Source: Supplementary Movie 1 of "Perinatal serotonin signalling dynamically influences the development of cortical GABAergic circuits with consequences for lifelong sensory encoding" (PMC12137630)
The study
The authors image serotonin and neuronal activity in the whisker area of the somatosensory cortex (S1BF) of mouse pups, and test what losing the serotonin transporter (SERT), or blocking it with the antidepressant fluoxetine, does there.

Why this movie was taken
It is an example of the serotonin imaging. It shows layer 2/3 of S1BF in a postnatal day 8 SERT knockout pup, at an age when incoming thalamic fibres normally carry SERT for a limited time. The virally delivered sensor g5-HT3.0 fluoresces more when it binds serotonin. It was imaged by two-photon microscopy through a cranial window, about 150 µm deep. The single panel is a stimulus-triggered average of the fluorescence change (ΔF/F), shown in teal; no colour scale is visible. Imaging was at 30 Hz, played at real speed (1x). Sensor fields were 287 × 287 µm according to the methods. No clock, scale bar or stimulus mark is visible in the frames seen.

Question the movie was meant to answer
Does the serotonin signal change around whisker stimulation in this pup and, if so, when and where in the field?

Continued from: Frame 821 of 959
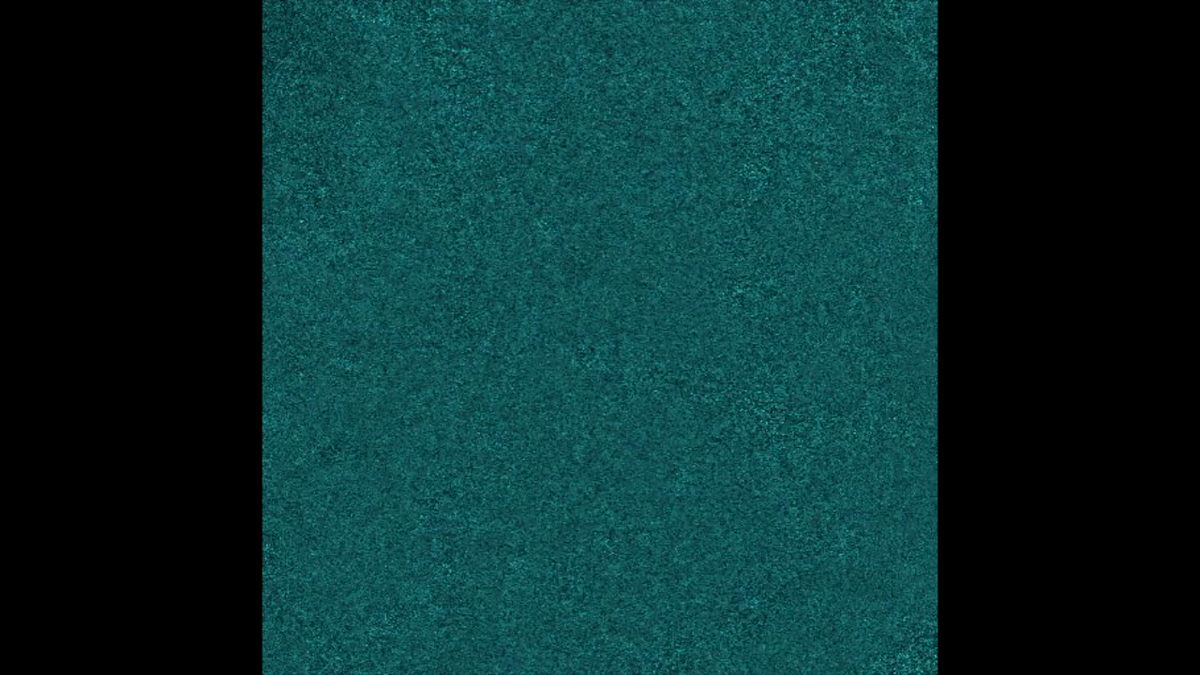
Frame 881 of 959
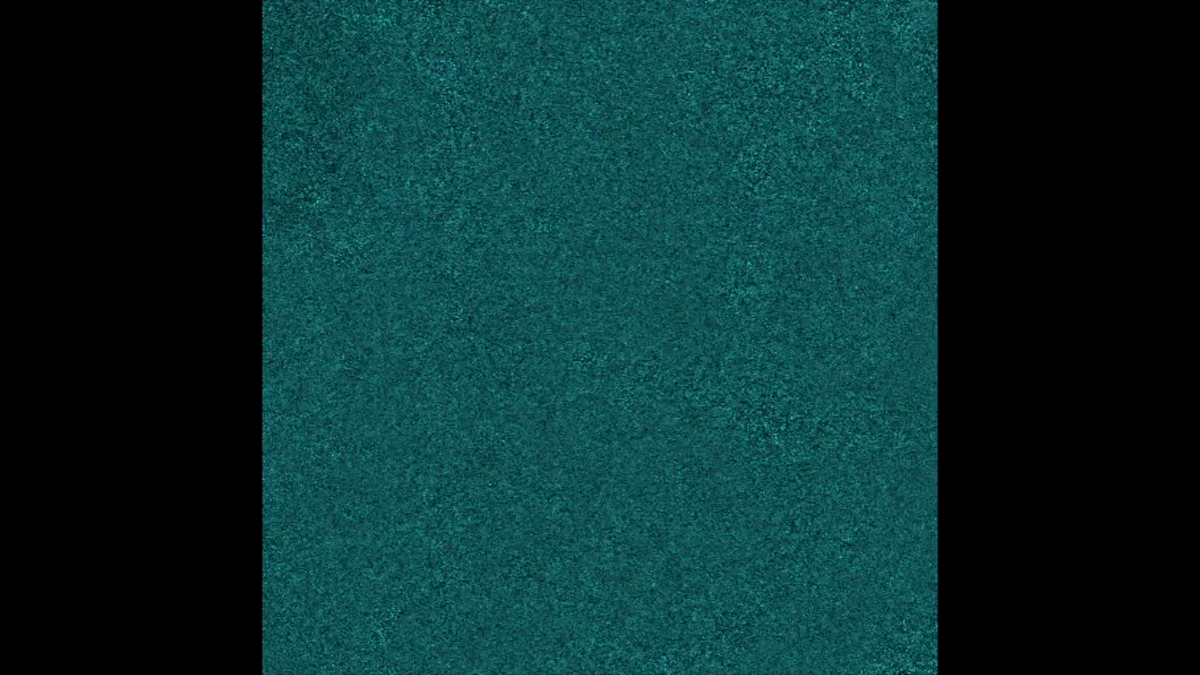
Extracellular serotonin in layer 2/3 still shows no general rise by about twenty-three and a half seconds after onset, and the neuropil across most of the field stays near its pre-stimulus level. The corner beside the lateral edge, already dim, sinks slowly a little further below its surroundings. The adjacent haze fades gradually over the same two seconds until it is almost level with the neuropil around it.

A slow local fall in serotonin could do both, as lingering serotonin is cleared without SERT, especially if resting serotonin is high. But the corner has the coarse speckle of weak baseline fluorescence, its signal falls below the opening level, and its decline began abruptly as the cell-sized spots vanished. A small focal shift, a change in blood volume or slow baseline drift is therefore likelier.

The cell-sized signals do not return as a group: the central site stays near the noise and the opposite corner patch only flickers. No late, slowly building serotonin response has appeared.

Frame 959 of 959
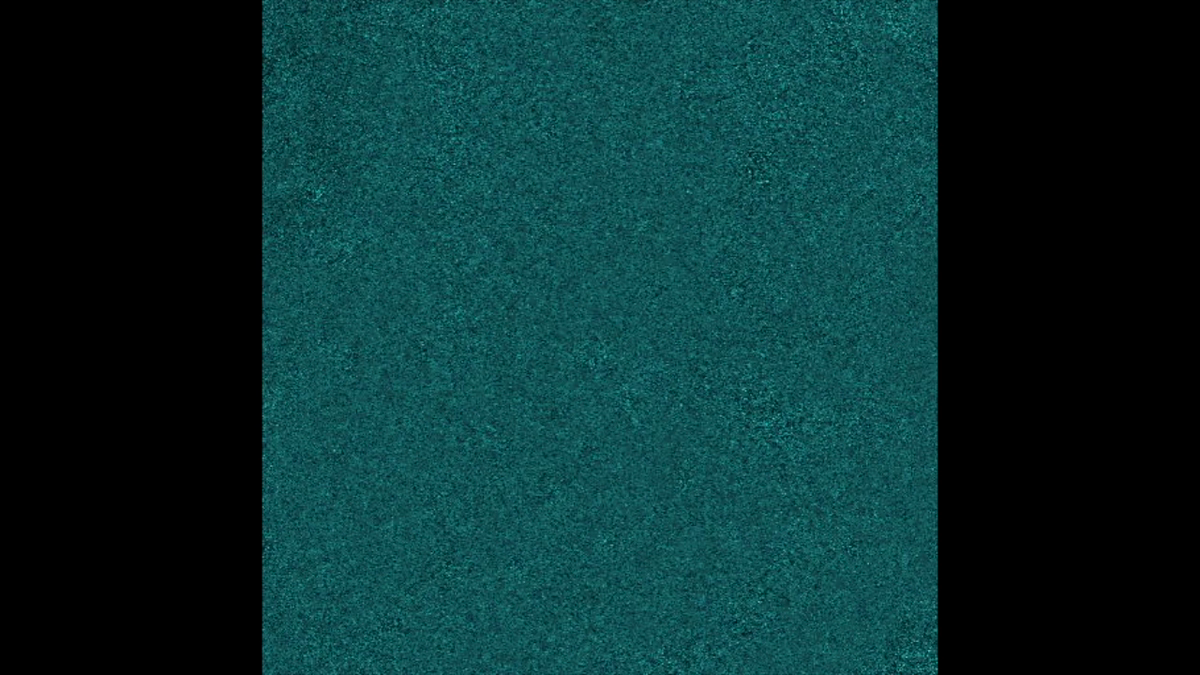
Extracellular serotonin in layer 2/3 shows no general rise through the end of the movie, about twenty-six seconds after onset, and most of the field still looks much like its pre-stimulus baseline. The dimming in the corner beside the lateral edge holds steady without spreading, and the haze next to it is gone, so a lasting baseline or focal change remains likelier there than falling serotonin.

For this pup, the movie therefore gives no clear evidence of a whisker-locked serotonin response. The signal does change after the stimulus, but mainly at sensor-poor sites with dark margins, as displaced tissue would. In adult whisker cortex, the same sensor showed a small whisker-evoked serotonin increase only after its signal was corrected with a second, inert fluorophore, because plain GFP changed too (PMC10853926). No such control is shown here, so a comparable response could be hidden. Raphe axons may also not release serotonin in step with the stimulus, or high resting serotonin without SERT may leave the sensor little room to brighten; these are guesses. Averaging also removes release not locked to the stimulus. Measured traces, and a comparison with pups that have SERT, would be needed to tell.

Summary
In other work, raphe axons release serotonin into the cortical extracellular space, while whisker input arrives separately through glutamatergic thalamic axons. In this knockout, neither raphe nor thalamic axons have SERT, so released serotonin should spread and linger. Sensor on cell membranes brightens as it binds serotonin, and can do so within about a quarter of a second (PMC12252544).

The first two seconds are probably the reference for ΔF/F. During the next four, before stimulus onset, the neuropil stays level except for a haze near one lateral edge, and several weak spots appear just before the label. These spots nearly vanish by about one second after onset, return from two seconds, and stand out at about twenty sites by 3.8 s. They are strongest at nine to ten seconds, fall by about half within two seconds, and fade by nineteen. The sites coincide with rounded gaps poor in sensor, such as cell bodies or vessels cut across, and nearly all share a dark margin on the same side that strengthens and weakens with the bright side. That favours slight tissue displacement. As the spots vanish, the corner beside the haze dims and stays dim, and the haze then fades. By about twenty-six seconds the rest of the field resembles baseline.

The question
The movie answers this partly. The sensor signal does change after stimulation: scattered cell-sized sites across the field strengthen from frame 241 to 291, peak around frames 451–471, and are nearly gone by frame 741. Their place in sensor-poor gaps, their paired dark margins and their weaker appearance before the label make displacement the main explanation, although a serotonin contribution cannot be excluded. The haze is slightly stronger at the same peak, and the neuropil on its side of the field is very slightly raised, but both follow the displacement in time. No barrel-sized or large field-wide rise is visible. A small response could be hidden: in adult whisker cortex the same sensor revealed its whisker-evoked increase only after correction with an inert fluorophore (PMC10853926). One averaged movie cannot establish that SERT loss causes any of this.

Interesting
First, the central site changes between crescent, bar and partial ring around a gap about 16 by 10 µm. It is probably a cell body or vessel shifting slightly, perhaps with posture or blood volume; confidence is fairly high that movement dominates, and low about its cause. A static second fluorophore, or a sensor mutant that cannot bind serotonin, would reproduce the pattern if movement causes it.

Second, the haze near the lateral edge spans about 40 µm, is present within a third of a second or so after the probable reference period, persists through the stimulus and outlasts most spots before fading over the last several seconds. It could be a local pool of spontaneously released serotonin, but baseline drift or a focal change is at least as likely, since it also varies with the displacement; confidence is low. Single-trial traces and silencing of raphe axons would test this.

Third, no large, diffuse build-up is visible despite missing SERT. Time-locked release may be weak, other clearance may suffice, or high resting serotonin may partly occupy the sensor. I am fairly sure no large rise occurs, but unsure why. Added serotonin would show the sensor's remaining range, and calibrated lifetime imaging, if the sensor's lifetime changes on binding, could estimate resting occupancy.

